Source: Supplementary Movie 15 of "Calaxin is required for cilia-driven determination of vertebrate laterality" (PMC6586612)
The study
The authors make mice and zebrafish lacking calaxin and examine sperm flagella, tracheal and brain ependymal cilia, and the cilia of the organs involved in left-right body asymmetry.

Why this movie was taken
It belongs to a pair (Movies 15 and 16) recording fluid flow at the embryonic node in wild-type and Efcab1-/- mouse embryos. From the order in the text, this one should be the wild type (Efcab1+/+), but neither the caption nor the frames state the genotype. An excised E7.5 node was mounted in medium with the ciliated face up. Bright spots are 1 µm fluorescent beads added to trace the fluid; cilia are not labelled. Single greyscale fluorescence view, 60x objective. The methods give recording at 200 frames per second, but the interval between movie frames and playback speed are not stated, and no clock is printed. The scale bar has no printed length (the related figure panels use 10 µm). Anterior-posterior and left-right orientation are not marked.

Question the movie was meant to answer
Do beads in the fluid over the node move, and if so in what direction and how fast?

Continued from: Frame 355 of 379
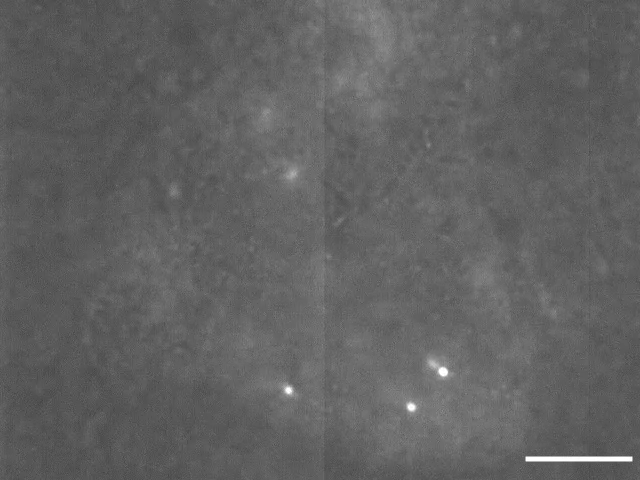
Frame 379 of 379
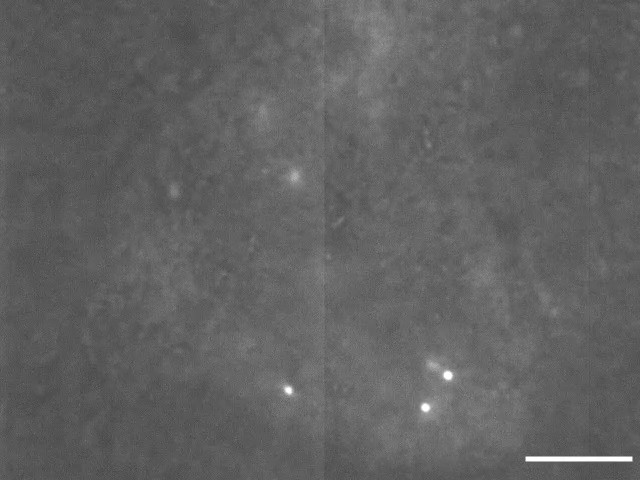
The fluid over this part of the node is carrying the former pair member away from the fixed bead while it goes on swinging, so stirring and transport occur together. This bead advances about 1.3 µm, if the bar is 10 µm, in four forward swings about six frames apart, each followed by a smaller return. The sharp neighbour follows by about 0.5 µm on a heading within about 40°. Its blurred companion barely moves and the fixed bead stays put.

The unequal forward and return swings resemble a ratchet, as expected when tilted pit-cell cilia push fluid more on the far half of their circle than on the near half. If each swing is one turn at about 10 Hz, the interval lasts roughly 0.4 s and the bead advances at about 3 µm per second, or twice that with a 20 µm bar. The stationary companion implies hindrance by tissue or slower fluid at its height.

Over the whole movie the sharp beads of this group make net progress the same way, on a shared beat-like rhythm. Steady node-wide flow and its relation to left remain unshown.

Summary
Pit cells of the mouse node each bear one tilted rotating cilium; together, in other work, these drive leftward flow that crown cells sense. Here passive beads report that fluid, while the cilia are unseen. Three neighbouring beads make net progress in nearly the same direction despite stalls, a reversal and detours. From frame 1 to 155 the leader travels about 12 µm, if the bar is 10 µm, fastest around frames 73-89 and 128-155; between about 123 and 187 it curls through a clockwise half-turn. It later leaves focus and is lost by 296. From 1 to 379 its neighbours progress about 8.5 and 6.1 µm. All three net headings agree within roughly 20°, so a persistent local current exists. On top of it, these beads and the one left from the blurred pair swing about every five to six frames, a rhythm that fixed beads and blurred beads farther away do not show and that rotating cilia best explain. Beads farther away move about 0.5-2 µm, no more than diffusion could give, and fixed beads exclude specimen drift.

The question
The movie answers this partly. Beads move: the three-bead group is carried one way past a fixed bead. Over the node of the paired movie, presumably the mutant, four tracked beads diffuse without this rhythm and end only 0.8-1.9 µm from their start in scattered directions over 519 frames, so the 6-12 µm here is flow, if the frame intervals match. Ciliary drive is strongly supported by the swing, though no cilium is seen. Speed depends on timing and scale. The swing would be about 36 Hz at 200 frames per second, but nodal cilia turn at about 10 Hz (PMC6124027), and in the paper's cilia movie (Movie 13) one turn takes about 22 frames, so this movie probably runs nearer 50 frames per second and lasts about 7 s. The leader then averages about 4 µm per second to frame 155 and its neighbours about 1. These double if the bar is 20 µm, as red blood cells in the paired movie suggest. Direction is only a guess: the leader's clockwise loops suggest a ventral view, and if the narrower end of the node is anterior, the drift runs toward left and posterior. Node-wide transport and genotype are not shown.

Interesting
First, neighbouring beads differ several-fold in speed, and distant ones barely move. Flow may increase with height above the pit cells, or some beads may be hindered by tissue. The difference is clear; its cause is uncertain. Three-dimensional bead tracking with labelled cell membranes would test this.

Second, each bead swings on its own: the rhythm is shared but the swings show no clear phase locking, and only the leader loops mainly clockwise (frames 85-245). Beads probably feel the nearest cilium, and drift is what remains after forward and return strokes partly cancel. The rhythm is clear, the single-cilium reading likely. Recording labelled cilia and beads together, with true timing, would show whether steps follow ciliary phase.

Third, beads change depth: the leader blurs and vanishes (237-296), while a member of the blurred pair sharpens (296-379). Fluid may circulate vertically, which could affect what crown cells sense. Depth change is fairly likely, vertical flow only possible. Fast volumetric tracking in intact nodes would test it, since excision may alter circulation.

